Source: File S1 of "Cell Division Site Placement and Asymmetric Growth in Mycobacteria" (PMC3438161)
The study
The authors use live-cell time-lapse microscopy of Mycobacterium smegmatis, a rod-shaped bacterium that elongates from its tips and lacks known homologues of the Min division-site system, to ask how it grows and where it divides.

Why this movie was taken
It follows a fluorescent cell-wall enzyme in living cells. M. smegmatis mc2 155 carries a tetracycline-inducible fusion of M. tuberculosis PBP1a (Rv0050), a penicillin-binding protein acting late in peptidoglycan synthesis, to mCherry (red). It serves as a marker of wall synthesis and of the septum. Expression was induced with 20 ng/ml tetracycline for 3.5 h before imaging, under agar medium containing tetracycline at 37°C. Cells appear dark on blue, apparently the transmitted-light image (the colours are not explained). Single panel, widefield; parts of neighbouring cells are visible. Images about every 10 min; the printed clock runs from 0 to about 6 h. There is a scale mark at bottom right, but its length is not given.

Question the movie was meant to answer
Where in the cell is PBP1a-mCherry over time, and how, if at all, does its position relate to where the cell divides?

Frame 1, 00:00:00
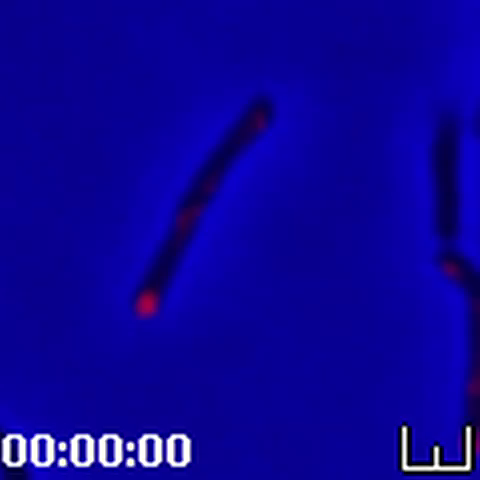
Mycobacterium smegmatis builds its rod by inserting new wall near the tips, unlike E. coli, which inserts wall along its sides. PBP1a works late in that process: class A enzymes of its type polymerise lipid-linked precursors into glycan strands and crosslink their peptides. To divide, the cell must redirect synthesis inward to build a septum, normally where FtsZ assembles. Without known Min homologues to keep division away from the poles, what positions that site is unclear. The movie asks whether PBP1a-mCherry marks the site and, if so, how early.

At the start, the central cell is a single, gently curved rod with no visible constriction, so it is probably between divisions. PBP1a-mCherry is strikingly unequal between its ends: one pole carries a compact, bright focus, the other only a weak one. This fits tip-based wall synthesis and might mean the poles differ in growth, but the tag reports where the enzyme is, not its activity, and induced expression could exaggerate a polar cluster. Fainter patches lie around mid-cell, too diffuse to call a septum. A neighbouring cell also has a focus near its end, while another shows almost no signal, so fusion levels probably vary between cells.

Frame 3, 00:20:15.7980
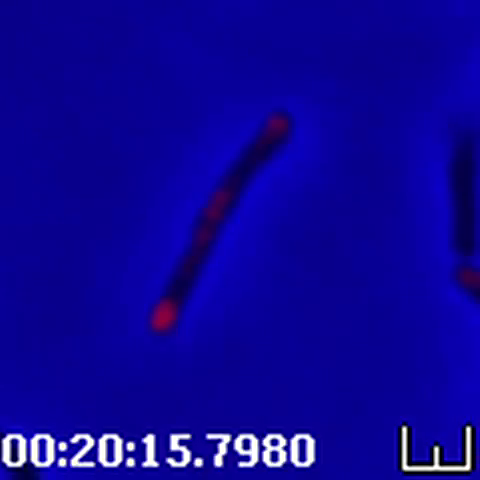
The cell holds its polarity but has not committed PBP1a to a division site. The same pole keeps the dominant PBP1a-mCherry focus through the whole 20 minutes, so the inequality is a stable feature of this cell and not a momentary fluctuation. The opposite pole keeps its weaker pool, now about half again as bright and more evident at the very tip, while the dominant focus is no brighter than before. That narrows the difference, but two frames of a faint, focus-sensitive signal are too few to call recruitment.

Along the middle third, faint patches fade and reappear at slightly different places without settling into one band. This could be membrane-bound enzyme moving between sites, or simply weak signal changing with focus; ten-minute sampling cannot separate these. No constriction has formed.

The rod has barely lengthened, if at all. At the usual doubling time of about three hours, only modest growth would be expected, so the cell may be adapting to the agar or slowed by the induced fusion. A bright polar cluster therefore does not by itself demonstrate fast tip growth.

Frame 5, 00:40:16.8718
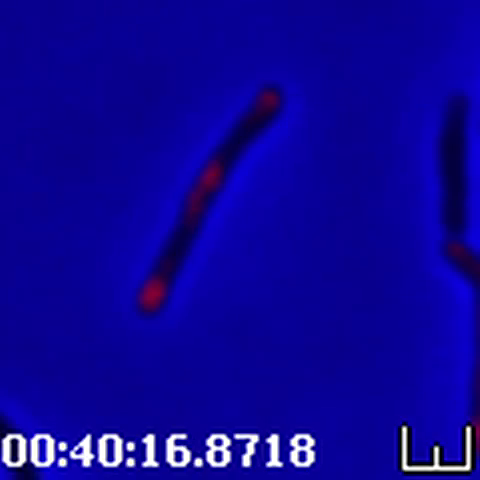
The cell now holds more PBP1a in its middle, but has not yet gathered it at one site. The mid-cell PBP1a-mCherry signal is stronger than at 20 minutes. It first merges into one broad patch near the centre, then becomes a brighter spot somewhat nearer the weak pole with a dimmer tail on the other side. Enzyme may be collecting there ahead of septum synthesis, perhaps recruited by early division proteins, but this is a guess: a committed septum should give a narrow band that stays put, and the sidewall shows no constriction. Patchy membrane-bound enzyme or a small focus change could look the same.

The dominant pole keeps the strongest focus, so the middle is not visibly gaining at its expense. The weak pole brightens briefly and fades again, which is fluctuation, not a switch in polarity. The rod is at most a few percent longer, so growth remains slow.

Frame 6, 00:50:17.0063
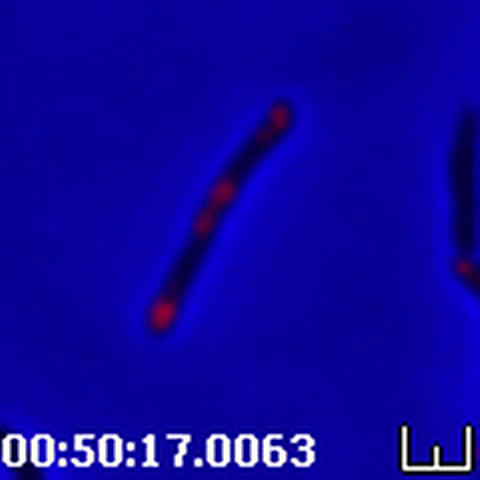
The cell now holds its mid-cell PBP1a in two separate clusters, so it still has no single site that can be called a septum. The brighter cluster, nearer the weak pole, keeps its place relative to both ends, about 40% of the cell length from that pole. The dimmer tail beside it has condensed into a second spot, so the pair straddles the cell's midpoint. They are spaced along the long axis, so they are not simply two edges of one septal ring seen from the side. They may be membrane patches where the enzyme collects, with the steadier one a candidate division site, but two frames of persistence are weak evidence, and slightly sharper focus could also separate the spots.

The dominant pole remains brightest. The weak pole shows a somewhat clearer tip focus with a faint patch behind it, within its earlier fluctuation. The cell has neither constricted nor measurably lengthened.

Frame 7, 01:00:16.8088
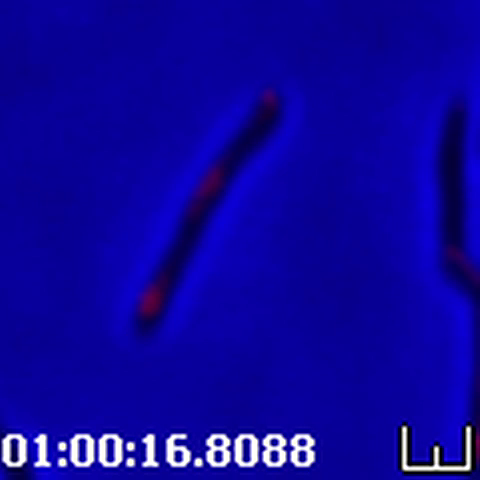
The cell keeps PBP1a in the same three regions, both poles and a zone around mid-cell, and shows no step toward division. PBP1a-mCherry dims at every site, and in the neighbouring cell too, so the likeliest cause is a focus shift or bleaching, not enzyme leaving the wall. The dominant pole still holds the strongest focus.

The two mid-cell clusters now read as one elongated patch with a faint tail, so their separation last time is weak evidence for two distinct sites. The brighter part still lies a little over 40% of the way from the weak pole. That place has now held for three frames, which modestly strengthens it as a candidate division site, though a septum should be a narrow band across the cell.

The dark tip beyond the dominant focus is probably not new wall: the fluorescence is displaced relative to the cell outline along the whole rod, and the polar foci are no farther apart. No constriction is visible.

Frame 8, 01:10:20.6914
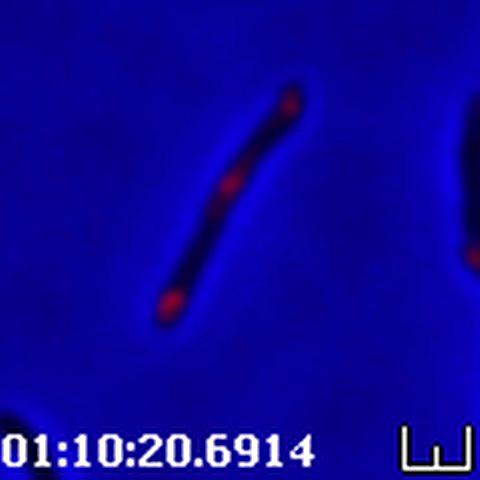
The cell keeps a PBP1a cluster at the same off-centre place, now for about half an hour, which strengthens it as a candidate division site. PBP1a-mCherry there is again a compact spot with fainter signal trailing along the rod on both sides, still slightly over 40% of the way from the weak pole to the dominant one. A cluster that returns to one position is more likely to be held there, perhaps by early division proteins, than to be drifting in the membrane. It is still not a clean band across the cell, and the sidewall shows no clear constriction.

Both poles and the neighbour's focus brighten too, and the signal again lines up with the cell outline. The dimming at one hour was therefore mostly focus, not bleaching, and this brightening is not evidence of new recruitment. The dominant pole remains strongest, and the unchanged distance between polar foci shows no measurable elongation.

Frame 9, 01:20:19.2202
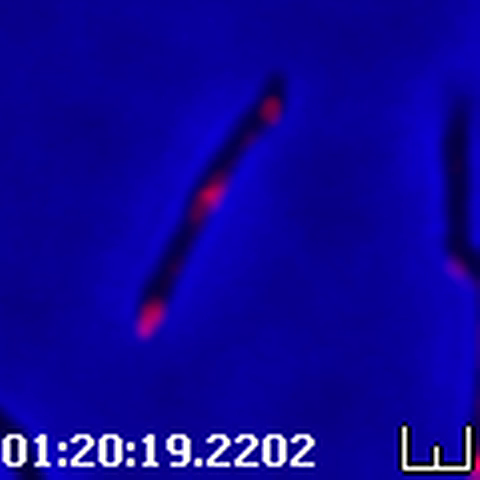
The cell now concentrates more PBP1a at its candidate division site, the clearest sign so far of enzyme being recruited there. The mid-cell PBP1a-mCherry focus has become about as bright as the dominant pole, having been clearly weaker ten minutes ago. All sites look brighter, so focus or exposure probably contributes, but the gain relative to the poles is harder to explain that way. The focus remains slightly over 40% of the way from the weak pole, now for about 40 minutes, so early division proteins may be holding it there. Its dim tail along the rod still argues against a finished septal band, and no constriction is visible.

The polar foci are about 5% farther apart than ten minutes ago, which hints that elongation is picking up, but the softly focused outline is no longer, so one frame cannot settle it. The fluorescence is again displaced from that outline, so the dark tip beyond the weak-pole focus is not evidence of growth.

The neighbour's focus, earlier called polar, now lies where its rod meets another angled segment, possibly a junction between sister cells.

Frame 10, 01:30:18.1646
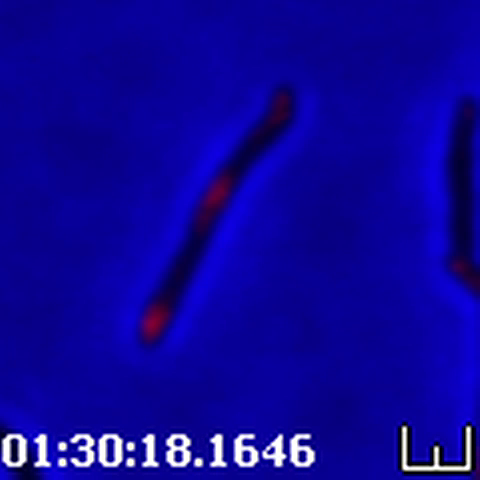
The cell keeps PBP1a at the candidate division site but does not sustain last frame's surge there, and its growth is now measurable. PBP1a-mCherry dims throughout this cell and in the neighbour's junction focus, so most of the loss is probably optical. Even so, the mid-cell cluster is again weaker than the dominant pole, which means the relative gain at 01:20 was either brief or a focus effect; calling it the clearest sign of recruitment was too strong.

The position is more informative than the brightness: the cluster remains about 43% of the way from the weak pole, now for roughly 50 minutes. It is still stretched along the rod, with a tail toward the dominant pole, and is not a septal band.

The outline is about 5% longer than at 01:10 and the polar foci are about 10% farther apart; since the start the rod has gained roughly 15%. Slow elongation in the first hour is therefore giving way to faster growth, as if the cell were recovering on the agar. The bend just behind the weak pole looks sharper, perhaps from off-axis tip growth or simply better focus. No constriction is visible.

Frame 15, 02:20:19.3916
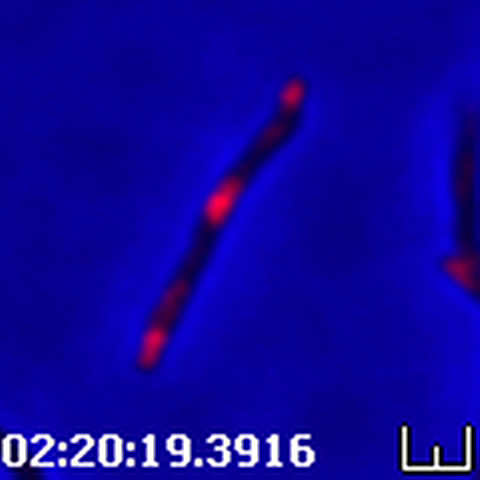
The cell grows faster and sustains PBP1a recruitment at its candidate division site. The mid-cell PBP1a-mCherry focus strengthens from about 01:40, outshines both poles from 01:50 and stays ahead through 02:20. General brightening, from focus or continued induction, cannot explain that relative gain. The tail toward the dominant pole has gone, leaving a core with a shoulder on the other side, as if enzyme were gathering into a septal zone. Its position, about 45% of the way from the weak pole, is little changed, but no constriction is clear.

The rod is roughly 15% longer than at 01:30, with both halves contributing. The segment beyond the bend has lengthened, so the bend probably marks older wall left behind as that tip extended. The "weak" pole, a small fraction of the dominant one at the start, now holds about half as much enzyme in total and comes nearer to it in peak brightness, so the early difference did not identify the only growing end.

Faint patches behind both tips may be enzyme left in their wake or moving along the membrane.

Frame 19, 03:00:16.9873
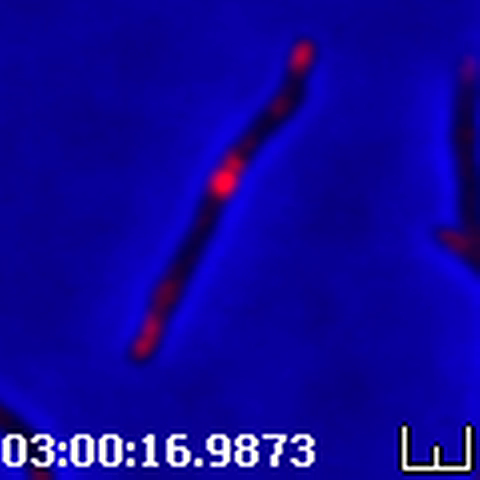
The cell has concentrated PBP1a into a tight focus at its candidate division site while both halves keep growing. From 02:30 to 02:50 the PBP1a-mCherry there is dimmer and stretched along the rod; other sites soften too, so focus probably contributes. By 03:00 it is a round spot about as wide as the cell, far brighter than either pole. In so thin a rod, a septal ring seen from the side would blur into such a spot, so septal wall synthesis is plausible, but no constriction is clear. A small tail toward the "weak" pole remains.

The focus stays about 46% of the way from that pole although the rod is roughly 9% longer. Its distance from the bend barely changes, while the segment beyond the bend lengthens by about a quarter, supporting tip growth over sidewall insertion in this half. The "weak" pole now looks brighter than the once-dominant one, whose enzyme is more spread out, so those labels no longer describe a fixed polarity.

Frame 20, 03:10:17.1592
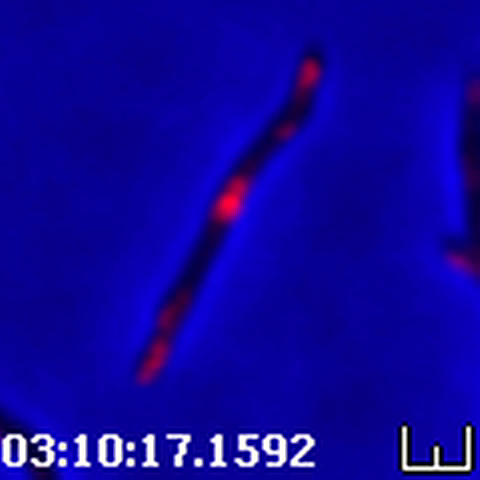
The cell keeps PBP1a at its candidate division site, but the enzyme has not condensed further into a septal band. The mid-cell PBP1a-mCherry focus is still much brighter than either pole and holds its place, about 45% of the way from the "weak" pole. It is less round than at 03:00: its core fades into signal on both sides along the rod, and the shoulder toward the "weak" pole is broader. Enzyme may still be exchanging between a septal zone and nearby membrane, but slightly softer focus would look similar. No constriction is visible.

The faint patch near the bend keeps almost the same distance from the mid-cell focus. That suggests enzyme held on older wall there, and little sidewall insertion between the two.

The polar signals are at most about 3% farther apart, too little to measure growth over one interval. The dark tip beyond the "weak" pole's focus reflects fluorescence again displaced from the outline, not new wall.

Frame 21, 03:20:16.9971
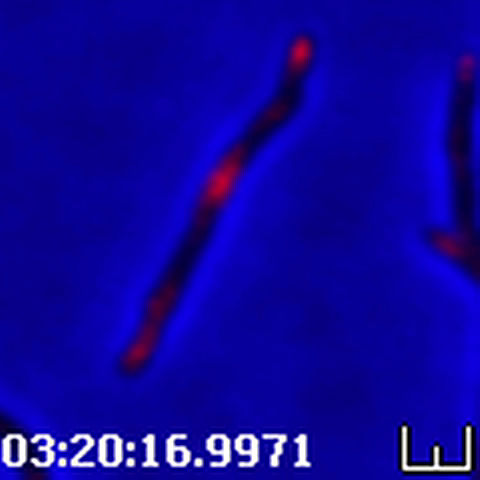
The cell keeps PBP1a at the candidate division site, but the 03:00 focus has loosened instead of tightening into a septal band. The mid-cell PBP1a-mCherry dims and stretches along the rod, tapering toward the "weak" pole, while that pole's tip signal becomes compact and about as bright as mid-cell. Uniform bleaching or a whole-cell focus shift cannot explain opposite changes. Some enzyme may be redistributing between septal and tip pools, but a slight tilt of the rod would also sharpen one end and blur the middle. Mid-cell looked similarly stretched at 02:30–02:50 before becoming compact, so this is no sign of abandonment, and the round 03:00 spot was not proof of a finished ring.

The centre of the cluster stays about 45% of the way from the "weak" pole, the more reliable evidence for a held site. The patch near the bend has spread into a fainter streak, perhaps still-mobile enzyme, which weakens the idea that it is fixed to older wall. Neither constriction nor growth beyond measurement error is clear.

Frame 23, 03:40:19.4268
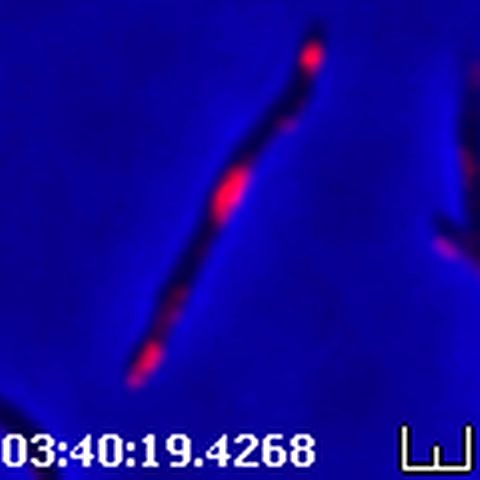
The cell again concentrates PBP1a strongly at its candidate division site, so the loosening at 03:20 was only temporary. By 03:30 the mid-cell PBP1a-mCherry is far brighter than either pole, and it stays intense at 03:40. The poles and the neighbour brighten too, so better focus probably explains much of the recovery; this weakens my suggestion that enzyme was moving between septal and tip pools. The cluster still lies about 45% of the way from the "weak" pole. It remains stretched along the rod, perhaps a zone of enzyme around a forming septum, and no constriction is clear.

Both poles also keep enzyme while mid-cell is loaded, so recruitment there has not visibly emptied the tips. The patch near the bend is compact again, at nearly its earlier distance from mid-cell, partly restoring the idea that it is held on older wall.

The polar foci are at most about 2% farther apart. The fluorescence is displaced sideways and away from the "weak" tip, so the dark end there is not new wall.

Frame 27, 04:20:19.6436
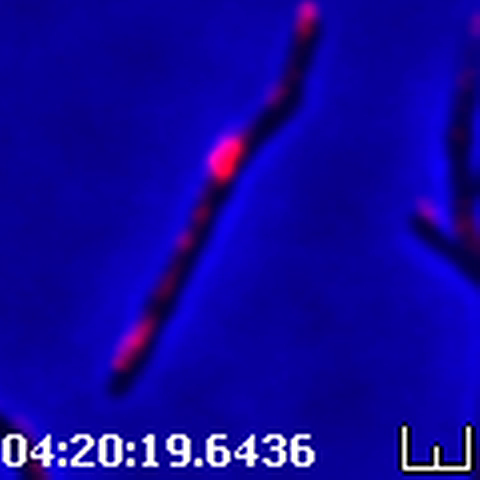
The cell keeps growing while it holds a dense PBP1a zone at the candidate division site. The mid-cell PBP1a-mCherry cluster dims at 03:50–04:00 along with the poles, probably through focus, but throughout remains the brightest site. By 04:20 it is intense and about as wide as the cell. It is shorter along the rod than at 03:40, but it was already that short at 03:50, and it looks longest in the frames that clip at full brightness. The zone is therefore staying put more than it is condensing step by step, and no constriction is clear. The site is still about 45% of the way from the "weak" pole.

The rod is about 7% longer, with both halves probably contributing. The segment beyond the bend lengthens while the bend stays a similar distance from mid-cell, again supporting tip growth. The once-dominant pole's enzyme is drawn out along the rod, and from 04:10 faint spots dot that half, perhaps membrane-bound enzyme outside the main sites. The fluorescence is displaced sideways and toward the "weak" pole, so the mid-cell bulge and dark opposite tip are not changes in wall shape.

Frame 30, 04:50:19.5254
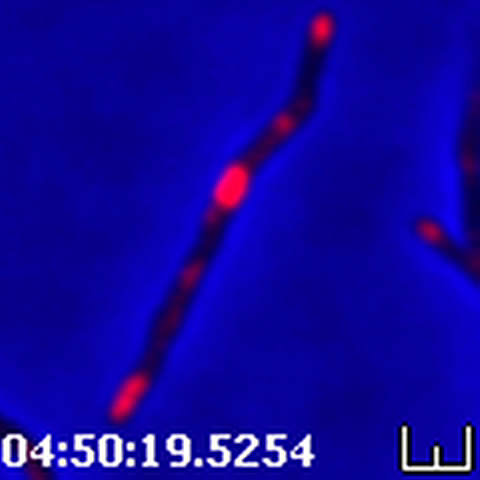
The cell keeps elongating from its tips while holding a dense PBP1a zone at the candidate division site, so tip growth and probable septum preparation overlap. PBP1a-mCherry dims along the rod at 04:30, then brightens at mid-cell, both poles and in the neighbour by 04:50, so much of that swing is probably focus. The mid-cell cluster is now an oval spanning the rod and realigned with its outline, but no shorter than at 04:20. A septal ring blurred by widefield optics could look like this, although the bright signal could hide a shallow constriction.

The rod is roughly 7–10% longer, with the once-dominant half probably gaining more, yet the cluster stays about 44–45% of the way from the "weak" pole. The patch near the bend keeps its distance from mid-cell, again arguing against much sidewall insertion there. Both tips remain loaded, one compactly and the other in an elongated cap, so the growing ends have not given up their enzyme.

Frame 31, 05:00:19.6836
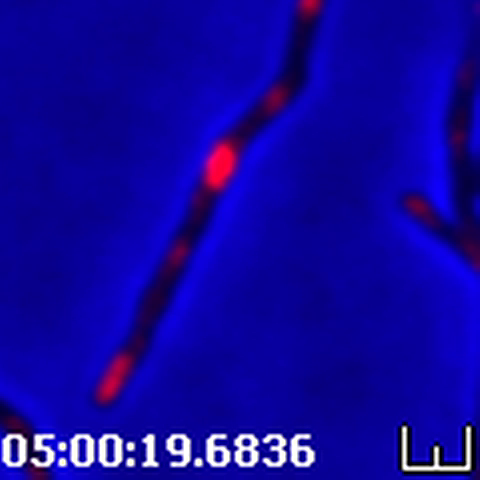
The cell keeps its dense PBP1a zone at the candidate division site and may be starting to bend there. At 04:50 and 05:00 the two halves meet at nearly 20°, against roughly 13° over the preceding hour and a half, and the corner now falls at the site. One reading is a septum nearly ready to part; the other is a growing rod being pushed into a curve, and the outline is not yet narrowed or clearly stepped.

Mid-cell PBP1a-mCherry stays intense while the once-dominant cap, the faint patches and the neighbour all dim. That need not mean enzyme is concentrating at mid-cell: a shared dimming suggests focus or bleaching, and a signal at display saturation would hide its own loss. The oval is slightly narrower but no shorter along the rod, so it has not tightened into a band.

The faint spot in the once-dominant half stays almost the same distance from mid-cell, as does the patch near the bend to within a few percent. Both could be membrane-bound enzyme held over older wall that is not expanding much. The "weak" tip now reaches the edge of the view, so whole-cell growth and the site's fractional position can no longer be judged reliably.

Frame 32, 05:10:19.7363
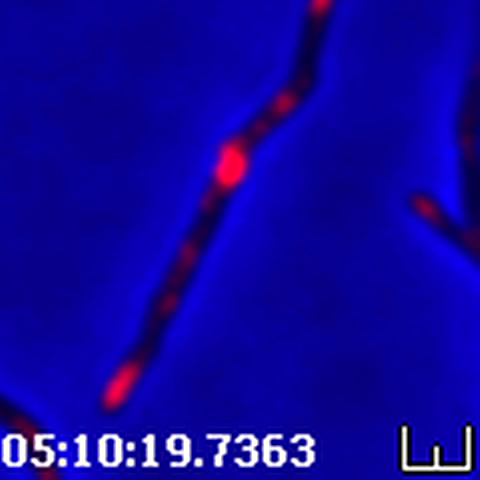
The cell may be starting to come apart exactly where PBP1a has been held. Its two halves now meet at about 21°, and one flank juts out at the site in the transmitted-light outline, making the rod there about a quarter wider than along its length. M. smegmatis daughters typically separate by a sudden snap about a hinge, within about 10 milliseconds of breaking and after the septum is complete [PMC4999543]. A kink with little earlier narrowing therefore fits a septum finished inside the bright zone, although one frame cannot exclude a local bulge.

The brightest part of the mid-cell PBP1a-mCherry signal is slightly shorter along the rod and broader across it, and its shoulder toward the "weak" pole fills the jutting corner. Enzyme is thus probably present on the side that would become a new pole.

The once-dominant cap regains brightness, so that tip has not lost its enzyme and last frame's dimming was probably optical. Another faint spot shows farther along that half. The cap lies at most 2–3% farther from mid-cell, close to measurement error. The "weak" tip remains at the edge of the view.

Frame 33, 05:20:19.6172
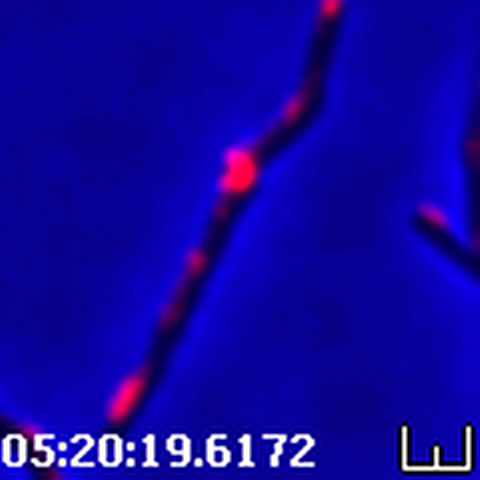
The cell is probably dividing at its PBP1a site: the outline is now stepped on both flanks, one half projecting on one side and the other half on the opposite side, as if two new ends no longer line up. The halves meet at about 23°, and the outline at the step is roughly a third wider than the rod. A septum that has split, leaving the daughters touching but tilted about a hinge, would produce this. A pair of ectopic growth tips is a less likely alternative; excess of the M. smegmatis homologue PonA1 can cause them [PMC4483258].

The mid-cell PBP1a-mCherry signal is broader and indented, with two lobes one after the other along the cell. Enzyme on both faces of a split septum would look like this. The fluorescence is displaced toward one flank in this frame, so the lobes cannot be matched exactly to the two ends, but the transmitted-light step does not depend on it.

The once-dominant cap, still bright, is no farther from mid-cell than ten minutes ago, so this interval shows no tip growth in that half. The bend patch also keeps its distance. The dark tip beyond the cap reflects displacement, not new wall.

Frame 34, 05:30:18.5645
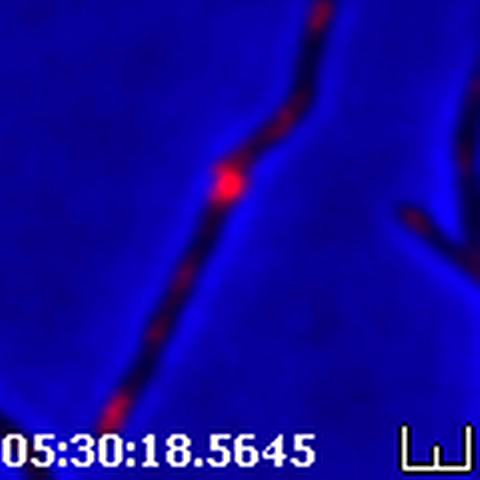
The daughters' new ends, if that is what they are, now sit more clearly out of line. The step at the PBP1a site persists in a third frame and has grown, with one corner projecting sharply on one flank and the outline about half again as wide as the rod. Persistence makes a passing focus effect unlikely and strengthens the reading that the septum has split between 05:00 and 05:20, leaving the two cells pressed together. In other work, newly divided M. smegmatis siblings often stay so closely apposed that they look like one cell by light microscopy [PMC6978421].

PBP1a-mCherry forms a rounder core about as wide as the rod, realigned with the outline, with a dimmer fringe reaching into the projecting corner. The caps, faint patches and neighbour's tip all dim strongly too, so the rounder shape probably reflects lower overall signal shrinking the saturated area and not enzyme condensing. Mid-cell remains by far the richest site.

The bend patch lies within a few percent of its earlier distance from the site. The once-dominant tip is now partly hidden at the edge of the visible field, so growth there cannot be judged.

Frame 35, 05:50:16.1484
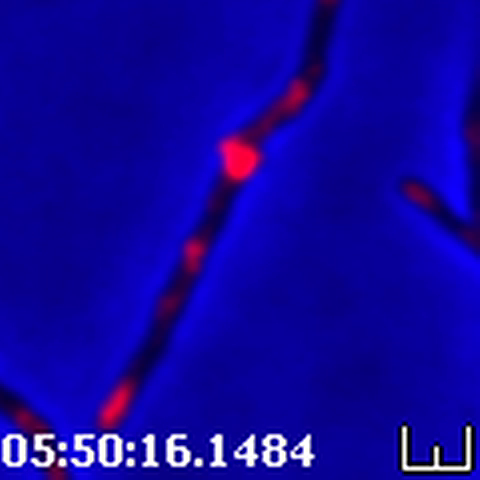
The cell has almost certainly become two daughters, still touching at the site PBP1a had occupied for hours. In the transmitted-light image both flanks now carry a pointed corner, one belonging to each half, and the outline there is over 1.6 times the rod's width. The mid-cell PBP1a-mCherry is larger and irregular because it now follows both corners, so the enzyme is probably shared between two new poles. Brightening elsewhere and display saturation add to its apparent size.

The distance from the bend patch to the inner spot, measured across the site, is nearly unchanged since 05:00, so the new ends have moved out of line more than they have elongated. This fits other work in which new poles grow slowly for about three hours before taking off [PMC6978421].

The once-dominant cap is about 10% farther from the site than at 05:10, most of the gain lying beyond the outer spot. That supports tip growth in this daughter, though its tip was partly hidden at 05:30.

The inner spot and the bend patch have become compact and much brighter, the inner spot also relative to the cap. Each lies toward the middle of its daughter, so they may be early sites for the next division. The "weak" tip has left the view.

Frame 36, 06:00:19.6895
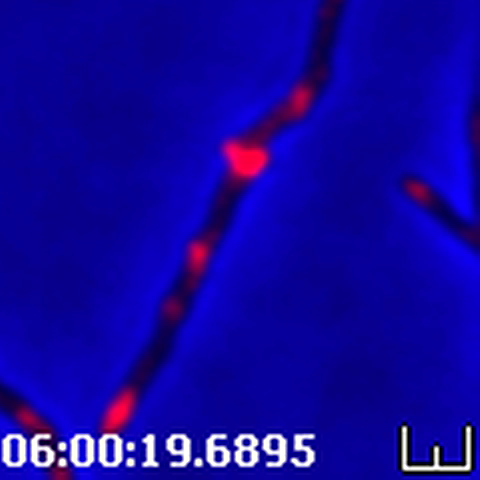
The two daughters remain in contact with their new ends side by side, each end rich in PBP1a. The mid-cell PBP1a-mCherry now lies more across the rod than along it, but a flat septum no longer explains this: the signal fills the two pointed corners that project on opposite flanks of the transmitted-light outline, one from each half. The corners reach slightly farther out than ten minutes ago, while the halves still meet at about 24°. A membrane stain would be needed to prove that the cytoplasms are separate.

The bend patch and inner spot keep their distance across the site to within about 1%, so the new poles show no measurable elongation. Both spots are brighter again, the inner one approaching the cap in brightness, which strengthens them as candidate sites for the next round of division. The cap is no farther from the outer spot, but its tip is partly hidden, so this interval says nothing about growth there.

PBP1a has stayed at both old tips throughout and, for more than four hours before the daughters parted, at one slightly off-centre site. In this cell that site became the division site, so PBP1a marked it well ahead of any change in shape.

